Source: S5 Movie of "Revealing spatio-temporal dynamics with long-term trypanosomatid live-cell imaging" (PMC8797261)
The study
The authors confine live, motile procyclic (insect-form) Trypanosoma brucei in small liquid-filled wells cast in agarose, film them for up to 24 h, and use this to study cell division and loss-of-function treatments.

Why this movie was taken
It tests a drug treatment with an internal control in the same well. Two cell types were treated with 2.5 μM 3MB-PP1 for 3 h, then plated together with the drug still present: TbPLKas cells, whose Polo-like kinase is mutated to accept this bulky inhibitor (unlabelled), and 427 "sentinel" cells without that mutation, which carry a cytosolic green fluorescent protein (labelled mNeonGreen; one methods passage says mClover3). Left panel: DIC, all cells. Right panel: green fluorescence of the same field, taken simultaneously. The yellow diamond follows the initial TbPLKas cell in both panels. The well is 100×100×5 μm; 40× lens, one image every 10 min for 24 h. Scale bar 20 μm.

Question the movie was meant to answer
How do the shape, flagella and division of the unlabelled and fluorescent cells compare over time in the same drug-containing well?

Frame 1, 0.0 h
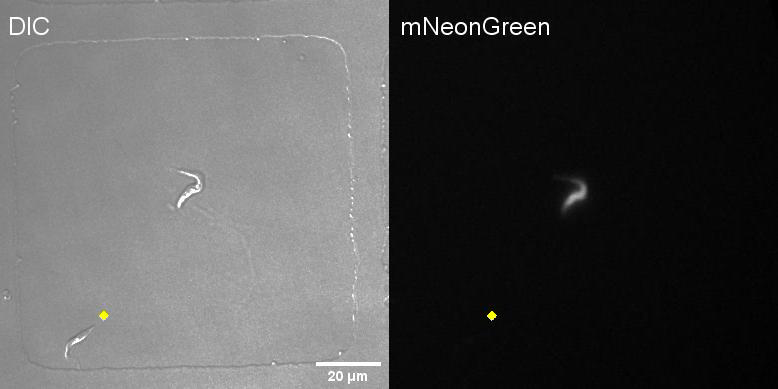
Two procyclic trypanosomes share one drug-filled well, so Polo-like kinase (PLK) loss can be compared with normal kinase activity in identical medium and confinement. Each cell has a microtubule-corseted body with a flagellum that emerges from a pocket near the posterior end and is attached along the body; its beat normally propels the cell with the flagellar tip leading. From other work, a dividing procyclic cell duplicates its basal body, builds a new flagellum beside the old one with its attachment zone, segregates kinetoplast and nucleus, then cleaves lengthwise from the anterior end. PLK acts early in this sequence, on the basal body, bilobe and attachment zone, so its inhibition is expected to leave the new flagellum misplaced or detached and to impair cytokinesis.

The sentinel, whose PLK should not accept 3MB-PP1, fills with cytosolic mNeonGreen and is caught in a hooked bend tapering to a thin end, a posture consistent with flagellar beating. The TbPLKas cell, in a corner of the well, is seen in DIC but lacks fluorescence, confirming its identity. After 3 h in drug it still has a slender, tapered body resembling the sentinel's. Neither is visibly cleaving, and flagellar number cannot be resolved here, so any early defect remains hidden.

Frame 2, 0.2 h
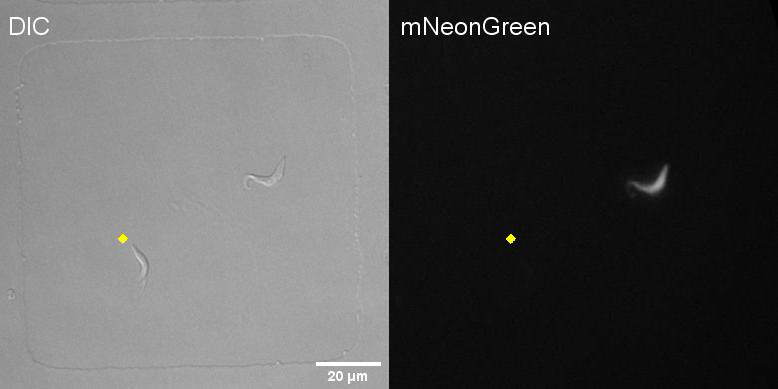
Both trypanosomes are still relocating and re-bending, so PLK inhibition has not visibly immobilised the TbPLKas cell. It has left its corner, with a net shift of about 30 μm, and curves into a shallow arc; the sentinel has moved a little over 20 μm. Ten minutes between images hides the paths, so these distances say nothing about swimming speed, and drift could contribute, but the changed postures in both cells favour flagellar propulsion.

The sentinel has swapped its hook for an open bend, with its thin end curled and only faintly filled by mNeonGreen. This is probably the tapering anterior, where little cytosol lies beside the attached flagellum, whose beat flexes the whole body.

Continued movement of the TbPLKas cell makes sense if its old flagellum was built before treatment, since PLK is needed mainly to assemble and position new structures. Neither cell shows a cleavage furrow, and body shapes remain comparable.

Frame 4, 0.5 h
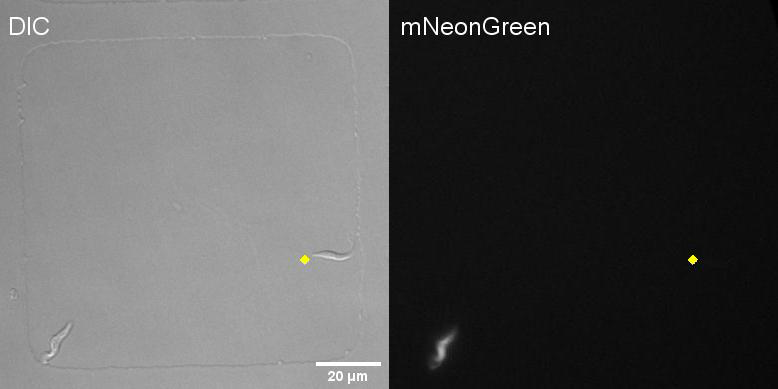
Both trypanosomes are swimming well enough to cross much of the well. After more than 3 h in 3MB-PP1, the TbPLKas cell therefore still has at least one working flagellum. Its net shifts over the two steps were about 20 and then 40 μm, against roughly 50 and then 37 μm for the sentinel. They moved in different directions, which argues against bulk fluid drift, but the intervals are too sparse for the differences to rank their motility.

Each cell has now met the agarose boundary. The TbPLKas cell lies nearly straight with one thin end flexed along the side wall; this is probably its anterior, pushed there by the flagellum. The sentinel kept its bent body and faint, curled thin end while crossing, then took on a serpentine shape in a corner, where continued beating against the walls may be buckling it.

Neither cell has visibly divided. Any failure to assemble or attach a new flagellum remains unresolved.

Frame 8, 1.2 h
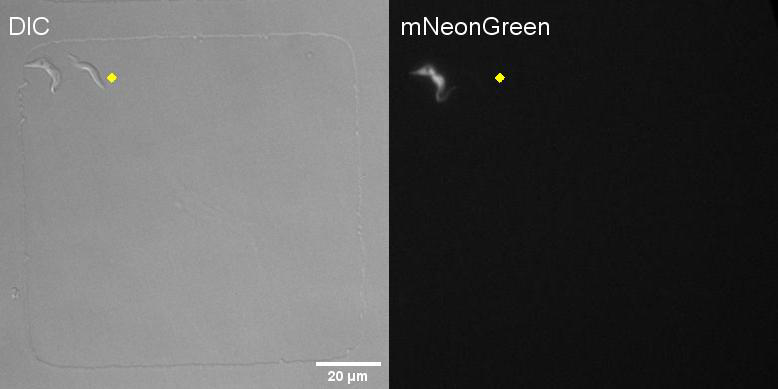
The TbPLKas cell remains strongly motile more than 4 h into 3MB-PP1, so at least one flagellum still drives its body. Its net shifts between successive images were roughly 50, 80, 70 and 40 μm as it moved between the well's interior and walls, against about 35, 23, 33 and 52 μm for the sentinel. The two often moved in different directions, again favouring swimming over drift. Their nearness in the same corner now is probably chance encounter plus confinement.

The TbPLKas cell stays slender, with a thin end that hooks and straightens, consistent with its anterior being flexed by an attached flagellum. The sentinel, apparently stouter, alternates between C- and S-shaped bends. Near its broader, probably posterior end, mNeonGreen now leaves a small dark spot, possibly an organelle or flagellar pocket excluding cytosol, though one blurred image cannot distinguish these from a fold.

Neither cell shows a cleavage furrow, and stoutness alone does not establish that the sentinel is further through its cell cycle.

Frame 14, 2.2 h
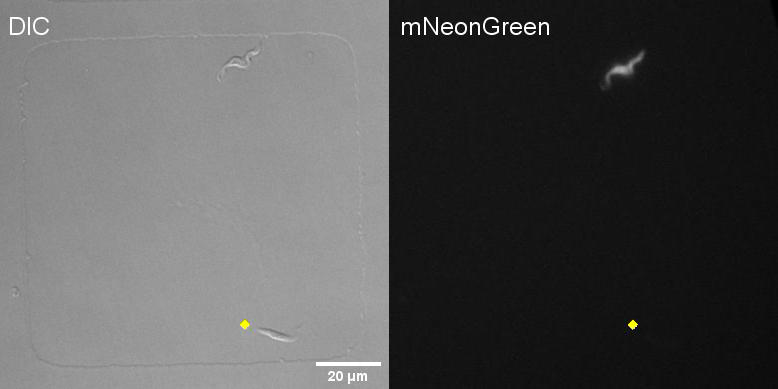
Both trypanosomes keep swimming without visibly dividing, so more than 5 h in 3MB-PP1 has not stopped the TbPLKas cell's flagellar motor. Its net shifts ranged from about 20 to 95 μm per image interval, the largest nearly spanning the well; the sentinel's ranged from about 10 to 70 μm. They left their shared corner in the same direction and lay close together mid-well, then separated, so any contact was not a lasting attachment.

The sentinel alternates between smooth arcs and sharper S-shaped bends, as expected when a beating flagellum flexes a springy microtubule corset. Its mNeonGreen is continuous in the later arcs, so the dark spot at 1.2 h was either transient or has turned out of focus. DIC showed a small round mark at the same place, which favours a discrete structure excluding cytosol over a simple fold, but its identity is unknown.

The TbPLKas cell remains slender, but a thin filament now angles away from one end. This may be the old flagellum's normal free tip or, less certainly, a detached new flagellum, which PLK loss would predict; the image cannot separate them.

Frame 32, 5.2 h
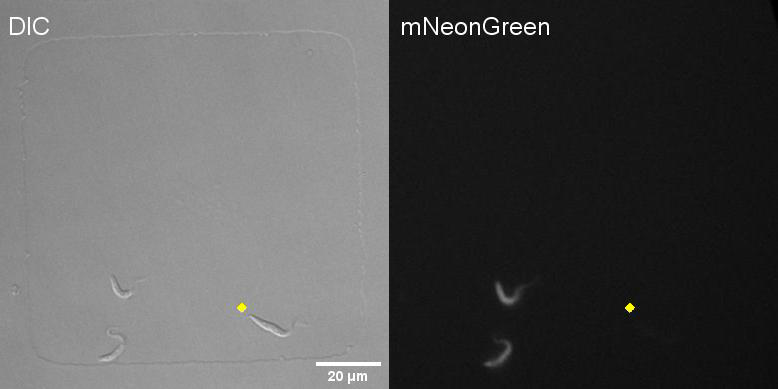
The sentinel has completed cytokinesis, between 2.2 and 2.7 h: one mNeonGreen-filled cell became two shorter ones, which then swam apart. Each daughter keeps a broad body and a faint, flexing thin end, consistent with each inheriting a working flagellum. The angular, thick-centred sentinel at 2.2 h was therefore probably in late division, not simply bending as I suggested. Confinement and 3MB-PP1 evidently do not prevent division when PLK is insensitive, although this cell may have begun its cycle before drug was added, so the daughters' next division is the stronger test.

The TbPLKas cell remains single and motile after more than 8 h in drug. It is now somewhat longer than either daughter, suggesting continued growth without cleavage, but it could simply be at a different cell-cycle stage. A curved filament again projects from one end; whether this is a normal flagellar tip or a detached flagellum remains unresolved.

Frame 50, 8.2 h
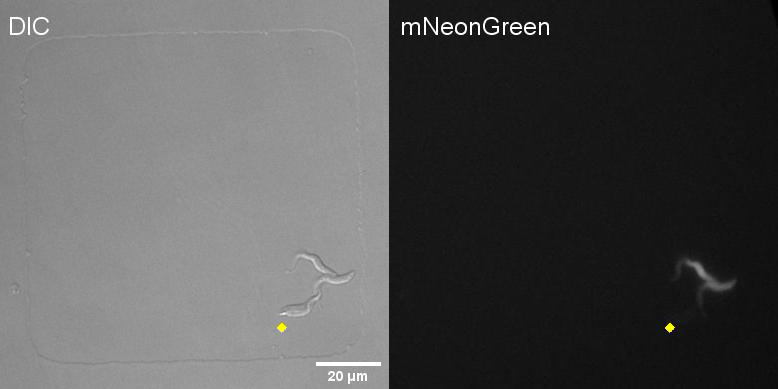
The TbPLKas cell is still one motile body after more than 11 h in 3MB-PP1, but it is thickening. It was slender at 5.7 h, was broad and spindle-shaped with a lengthwise ridge by 7.7 h, and now has a swollen end and a thinner remainder. The simplest reading is continued growth without successful cleavage, as expected if PLK loss impairs new flagellum attachment and cytokinesis. A change of orientation in the shallow well could exaggerate the width, and the ridge could be a flagellum, a fold or a stalled furrow.

The sentinel daughters have not divided again. They remain slender, with flexing thin ends, and look somewhat longer than just after division, consistent with growth. At under 6 h old they are not overdue, since procyclic cycles usually take about 8–10 h.

All three cells now touch, after swimming in from separate places. mNeonGreen extends into part of the wavy thread beside the TbPLKas cell, so that stretch is probably a sentinel's anterior rather than a detached TbPLKas flagellum.

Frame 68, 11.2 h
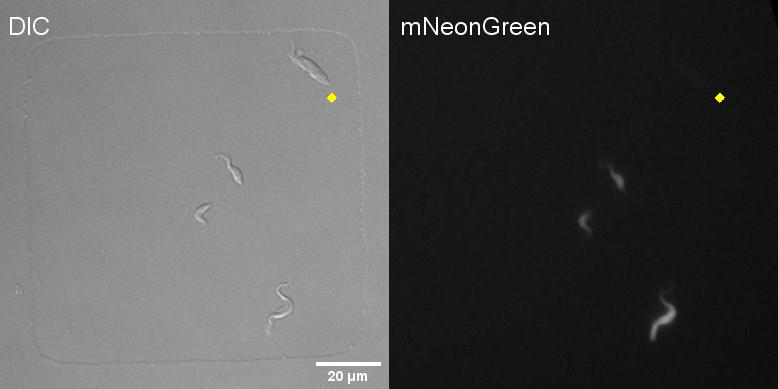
One sentinel daughter has completed a whole cell cycle in 3MB-PP1, the stronger test set earlier. Between 11.0 and 11.2 h, the dimmer daughter, which had become broad in the middle, was replaced by two short, dim mNeonGreen-filled cells. At roughly 8.5–9 h after its own birth, this is normal procyclic timing, so neither the drug nor the well is blocking PLK-insensitive cells. Its brighter sister is still single, but modest asynchrony between sisters is unsurprising.

The TbPLKas cell, after more than 14 h in drug, has not divided, and it now carries loose flagellum-like material. At 9.2 and 10.0 h a slender loop stands off its body, at 10.0 h near the thicker, probably posterior end, while the opposite end still tapers into a flexing tip. From 10.5 h a small knob rides on its flank, probably the same loop coiled up, though a membrane bleb is possible. A new flagellum that emerges near the posterior without attaching would look like this; in other work, PLK depletion shortens the new attachment zone and detaches the new flagellum (PMC7653357). Flagellar number still cannot be counted.

The body is about twice its starting area in silhouette and wider than any sentinel in several positions, so it is probably growing and duplicating contents without cleaving. Its large displacements show it still swims. Its barely detectable fluorescence is probably autofluorescence from a thicker body.

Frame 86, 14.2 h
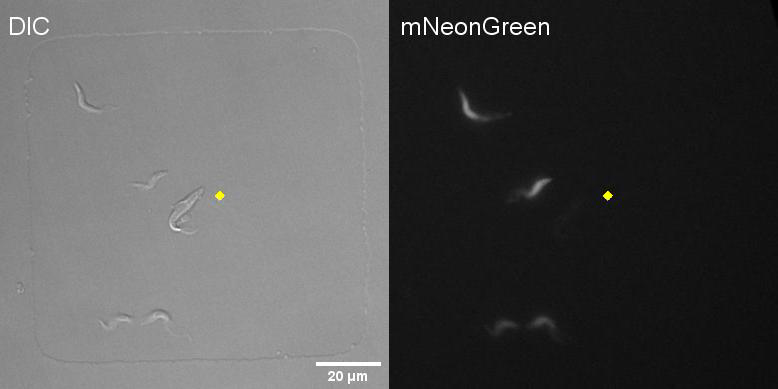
The second sentinel daughter has now divided too, between 11.2 and 11.3 h, within about 20 min of its sister. Both sisters therefore completed a cycle of roughly 9 h, so 3MB-PP1 and confinement leave PLK-insensitive division nearly synchronous as well as on time. The four granddaughters remain two brighter and two dimmer, as expected if each pair inherits its mother's cytosolic mNeonGreen. The elongated pair at 13.2 h was a bright and a dim cell in contact, not a new division: they had parted by 13.7 h and the count stayed at four.

The TbPLKas cell, now more than 17 h in drug, is still one body, with ridges and uneven thickness, and it keeps crossing the well. A small ring-like knob travels with it in most images from 11.3 to 13.7 h, sometimes several micrometres off the body; at 13.7 h fine threads run beside it. At 14.0 h a loop sits at the blunter, probably posterior end while the far end tapers into a flexing tip. A structure that follows the cell across the well must be tethered, so this is probably a detached flagellum coiled into a loop, though a bleb on a thread is possible. Growth and internal duplication probably continue without cleavage, although neither nuclei nor flagellar number can be counted here.

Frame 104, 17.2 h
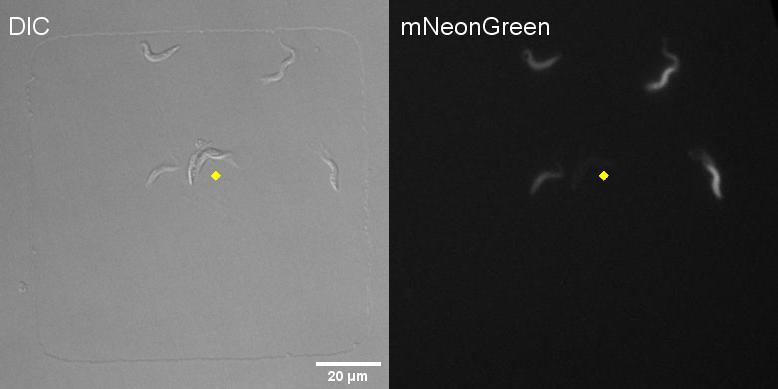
The TbPLKas cell shows its clearest loose flagellum yet, and then almost stops travelling, now more than 20 h into 3MB-PP1. At 14.3 h a long thin thread arches off the body near its probably posterior end; at 14.5 h it trails nearly straight for about 14 μm, and at 14.8–15.3 h it is coiled into a knot at its free end. Its length, thinness and changing curvature fit a new flagellum that grew without attaching, as PLK loss predicts, better than a drawn-out cell end. The opposite end still tapers and flexes, as an attached flagellum would make it do.

The cell covered about 55–80 μm in each 10 min from 14.8 to 15.7 h, but only about 5–20 μm per 10 min since, while sentinels still cross much of the well. It is still beating, since its posture keeps changing, from a swollen crescent to a compact body with several points, and now to two bent arms with looped material at their junction. Flagella pulling in different directions, or a detached one adding drag, could explain the slowing. The arms could also reflect an incomplete cleavage, but no separate daughter has appeared.

The four sentinel granddaughters have not divided. Those that touched at 14.7 h and clustered at 16.7 h swam apart, leaving two brighter and two dimmer cells. At about 6 h old they are not overdue, and they keep slender bodies with flexing thin ends.

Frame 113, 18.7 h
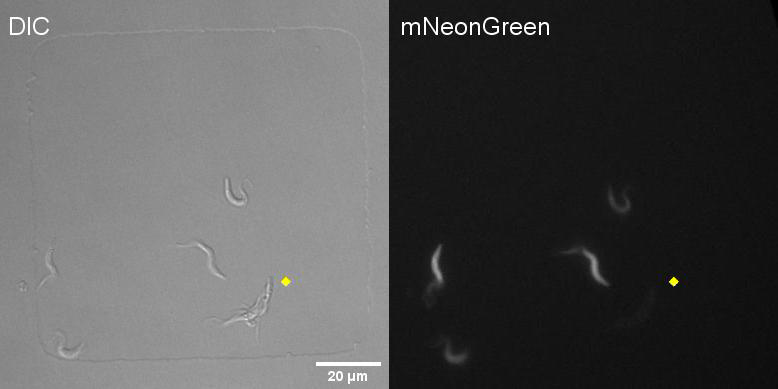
The TbPLKas cell is now a branched body that remains joined after more than 21 h in 3MB-PP1, and one of its branches looks like a free flagellum. From 17.5 h a thin process about 8 μm long stands out beside a small ring-like loop at the fork, while the thicker arm next to it tapers into its own flexing tip. The same arrangement returns in several poses up to 18.7 h, so it belongs to the cell and is probably a looped, largely detached flagellum beside an attached one. The thick arms remain one body; the fork could be a stalled furrow, but no cut passes through. Repeated growth and duplication without completed cleavage is the likeliest cause, though nuclei are unlabelled and flagella cannot be counted.

The cell still moves, by about 6–20 μm between most images and then about 45 μm in the last 10 min, so the slowing since 15.8 h may be lifting. Several flagella pulling in changing directions could explain such uneven progress.

The four sentinel granddaughters, now about 7.5 h old, stay slender, cross most of the well and have not divided. They are nearing, but have not passed, their mothers' roughly 9 h cycle.

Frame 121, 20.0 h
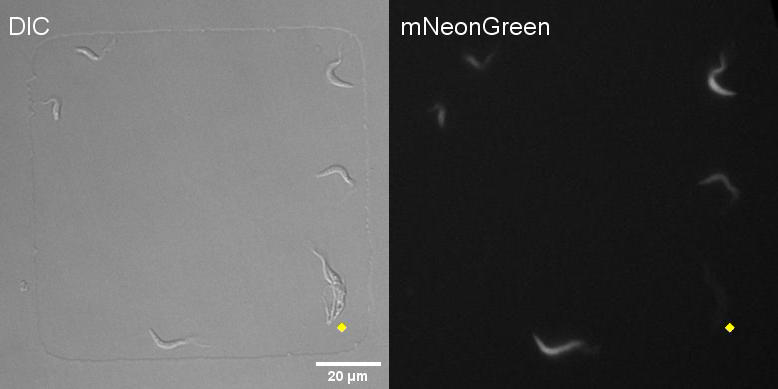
A third sentinel division round has begun in 3MB-PP1. Between 19.8 and 20.0 h, one dim granddaughter, kinked and irregular just beforehand, was replaced by two short, dim mNeonGreen-filled cells about 20 μm apart, each with a thin end. Its cycle lasted about 9 h, matching its mother's, so PLK-insensitive cells keep normal timing late in the experiment. The two brighter cells and the other dim one remain single. At 19.8 h, the bright cells only touched end to end, then swam apart.

The TbPLKas cell is still one joined body after 23 h in drug. It was forked at 18.8 h, then a hooked, thick crescent, and now has one tapered arm and two lumpy points lying side by side. These may be partly cleaved lobes or flagella-bearing ends, which DIC cannot distinguish. It shifted about 95 μm in 20 min and then 65 μm in 10 min, so the slowing around 17 h was temporary: the main persistent defect is in shape and division, not flagellar beating.

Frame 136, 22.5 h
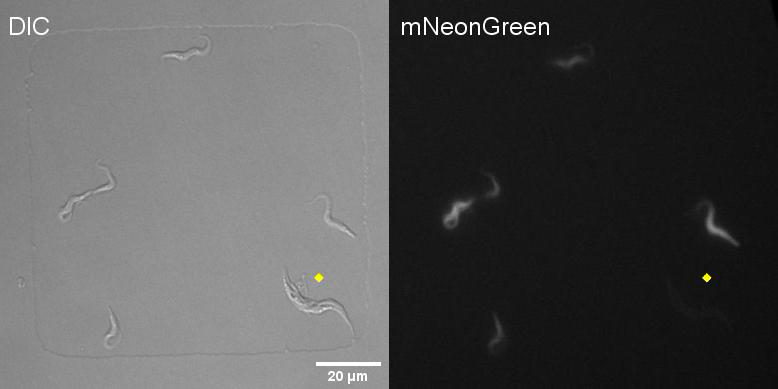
The TbPLKas cell, after more than 25 h in 3MB-PP1, is still enlarging as one uncleaved body, now roughly 30 μm along its curve and broader than any sentinel. It has gone from a ridged spindle to a long arc with one tapered end and one split into points, beside which thin curled material sits. A similar curl or knob was at one end at 21.7 and 22.0 h, so it is probably a detached flagellum or drawn-out cell end, though shed fragments are possible. The cell still swims: it crossed almost the whole well between 21.3 and 21.7 h before lingering in a corner.

The sentinels remain slender, separate swimmers. Tangled cells at 20.8 h and later pairs were contacts, since the count returned to five. The three undivided granddaughters are now about 11 h old, past their mothers' 9 h cycle, so my claim of normal late timing holds for only one cell. Normal variability, nutrient depletion, light exposure or residual drug effects could explain this; the movie cannot distinguish them.

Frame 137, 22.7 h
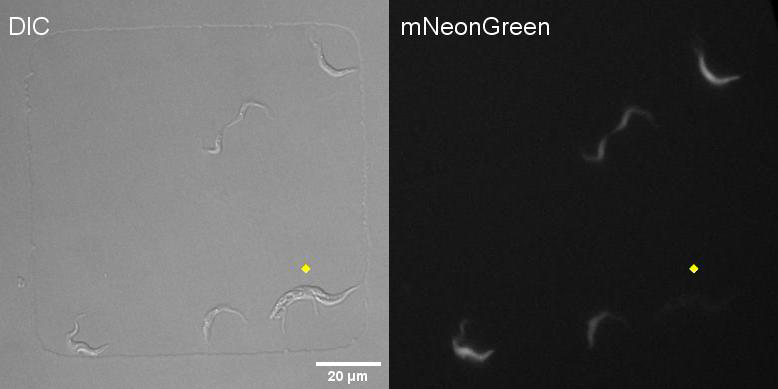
The TbPLKas cell stays one uncleaved, roughly 30 μm body. It shifted only about 5 μm but re-bent, so its flagella or body are still active. Its thick half remains lumpy, and thin processes now hang from the lumpy end and mid-body while the other end tapers to the wall. The loose curl seen beside it is no longer there, which favours a structure moving with the cell, probably a partly detached flagellum, over a shed fragment. DIC cannot prove these processes are flagella.

Among the sentinels, two dim mNeonGreen-filled cells now lie end to end, with tapered ends outward. This resembles late cytokinesis, when a thin bridge joins the posterior end of one sister to the side of the other (PMC4159584), but here it is most likely a contact between existing cells. With the pair counted as two, there are two brighter and three dim sentinels, the same five as before, and each member of the pair holds about as much signal as the third dim cell, not half. The thin strand beside one brighter cell adds no extra signal, so it is probably that cell's own anterior. The three delayed granddaughters, more than 11 h old, therefore still seem undivided.

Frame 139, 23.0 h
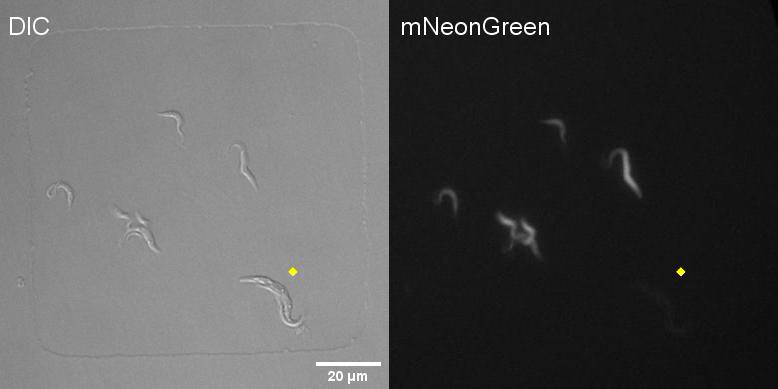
No new sentinel has separated since 22.7 h. At 22.8 h mNeonGreen shows the same two brighter and three dim cells. By 23.0 h one brighter and two dim sentinels are separate, while the rest form a tangle with two bright limbs and several thin ends. The tangle's total signal roughly fits one brighter and one dim cell crossing, but that total would be the same if the brighter cell had just divided, since sisters share their mother's cytosol. Two bright limbs keep division open; only separation would distinguish these.

The TbPLKas cell is still one large body after almost 26 h in 3MB-PP1. It shifted only about 10 μm but re-bent from an arc to a hooked S, so it retains active bending. One end now curls around small pieces of material, while the processes below it at 22.7 h are no longer distinct. They probably moved or reoriented with the body, as partly detached flagella could, but DIC cannot identify them.

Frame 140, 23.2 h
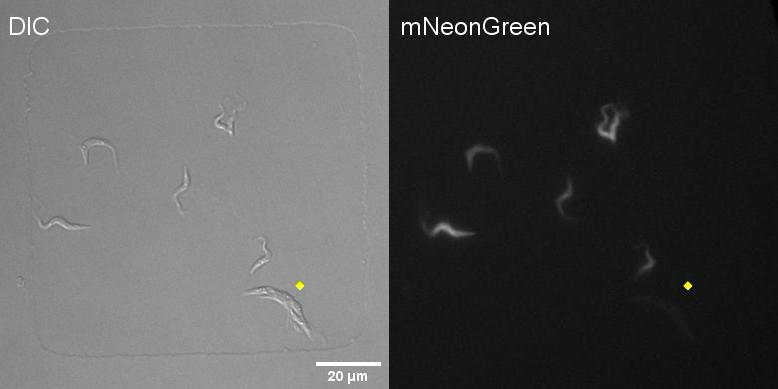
The TbPLKas cell is still one uncleaved body, about 25-30 μm along its curve and far broader than any sentinel, after more than 26 h in 3MB-PP1. It shifted only about 5 μm but unbent from a hooked S into a shallow arc, so it keeps active bending. Fine processes are again distinct beside its lumpy half, as at 22.7 h, which supports structures that move with the body, probably partly detached flagella.

The sentinel tangle has resolved into separate cells: mNeonGreen now shows two brighter and three dim cells, the same five, so it was most likely a brighter and a dim cell crossing. One brighter cell, however, now has two bright limbs meeting at a pointed base, each tapering toward a thin end. This could be a delayed division, with sisters still joined near their posterior ends, or one sharply folded cell; a sixth separate cell would decide.

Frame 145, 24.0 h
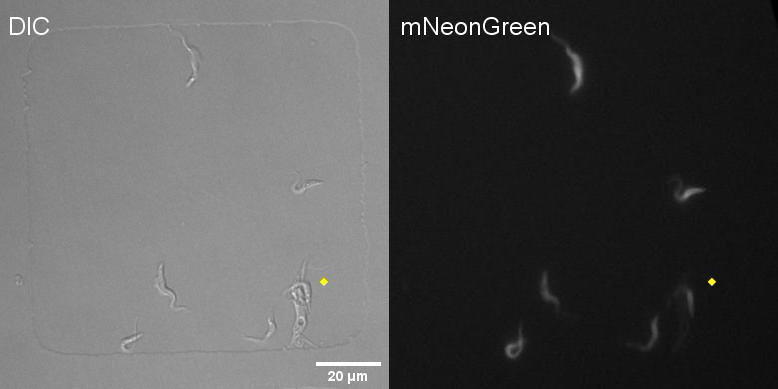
A delayed sentinel has completed cytokinesis, so PLK-insensitive cells can still divide after almost 27 h in 3MB-PP1. The two-limbed bright cell at 23.2 h was therefore probably two linked sisters. By 23.5 h, mNeonGreen shows one large bright cell, two shorter cells that each hold about half a bright cell's signal, and three dim ones, and six cells persist to 24.0 h. The dividing granddaughter was about 12 h old against its mother's roughly 9 h. One bright and one dim granddaughter remain undivided, so this late cycle is slower, though not blocked.

The TbPLKas cell ends as one body after 27 h in drug, while one sentinel has become six. It has almost stopped travelling: it shifted by no more than about 5 μm in each 10 min and held much the same arc from 23.3 to 23.7 h, while sentinels still crossed the well. It then reoriented into a lumpy, many-pointed mass with round inclusions, possibly vacuoles or folds; part of the fringe is a dim sentinel lying against it. The reorientation shows it is still alive and moving, but an enlarged body, loose flagella, the corner or declining health could each hold it in place. Persistent failure to cleave fits PLK being needed for division. Flagellar detachment remains likely, since a tethered curl stays beside its narrower half, but DIC leaves flagella and nuclei uncounted.

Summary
A procyclic trypanosome swims with a flagellum attached along its body. It multiplies by building a second flagellum, segregating its organelles and cleaving lengthwise; from other work, PLK is needed early in this sequence, and its loss detaches the new flagellum and impairs cytokinesis (PMC7653357). At 0 h both cells were slender and, over the next hours, motile. The mNeonGreen sentinel divided at 2.3–2.5 h. Its daughters divided at 11.0–11.2 h and 11.2–11.3 h, a cycle of roughly 9 h. One granddaughter divided at 19.8–20.0 h and another, at about 12 h old, between 23.2 and 23.5 h, giving six slender swimmers.

The TbPLKas cell never visibly divided. Its silhouette grew from about 25 μm² to nearly 100 μm², while the sentinels' stayed near 20–35 μm². It thickened by 7.7 h, carried a loose loop by 9.2–10.0 h, trailed a thread about 14 μm long at 14.5 h, and was branched beside a looped free process at 17.5–18.7 h. It moved little between 15.8 and 18.5 h, crossed most of the well again by 20.0 h and at 21.3–22.0 h, then hardly travelled in the last 2 h. By 24.0 h it was a lumpy, many-pointed mass. Growth and internal duplication probably continued without completed cleavage.

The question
The movie answers clearly for division and shape, and partly for flagella. In the same drug-containing well, one sentinel became six (2.2, 14.2 and 24.0 h) while the TbPLKas cell stayed single. Sentinels kept slender, tapered bodies; the TbPLKas cell changed from slender at 2.2 h to broad and ridged at 14.2 h and enlarged and multi-pointed at 22.5 and 24.0 h. Repeatedly it had a looped or trailing thread, first near its probably posterior end, that moved with it, very probably a new flagellum that never attached; similar loops stand off TbPLKas cells in the study's film of those cells alone in drug. The sentinels showed no such lasting thread. DIC cannot count flagella or nuclei. The sentinels argue against general drug toxicity or confinement as the cause, at least until their later divisions became slower. There is only one starting cell of each type and no untreated TbPLKas cell.

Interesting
First, sentinel timing spread late: second-round sisters divided within about 20 min of each other, but third-round divisions fell near 9 and 12 h, with two granddaughters undivided at about 13 h. The delay is fairly certain, its cause unknown. A drug effect is not required: in the study's film of untreated cells of another line, two sisters sharing a well took about 13 h to divide. Nutrient depletion, light or residual drug effects could contribute; many wells with and without drug, light dose and fresh medium would separate them.

Second, the TbPLKas cell slowed, recovered large displacements, then slowed again. Multiple flagella may alternate between opposing and cooperating, and a loose one may add drag; the final slowing could instead be size, the corner or failing health. I am confident of the pattern, not the mechanism; fast imaging with labelled flagella and attachment zone would test it.

Third, the first two sentinel daughters began with nearly equal mNeonGreen, typically within about 10%. Over the next cycle one's total rose by well over half while the other's stayed flat, leaving almost a twofold difference that their descendants kept. This argues against unequal inheritance and suggests one sister made little net reporter in that cycle; the dim line's total rose again in the next cycle. Focus and thickness affect brightness, so volume-corrected imaging with a second fluorescent protein would test it.

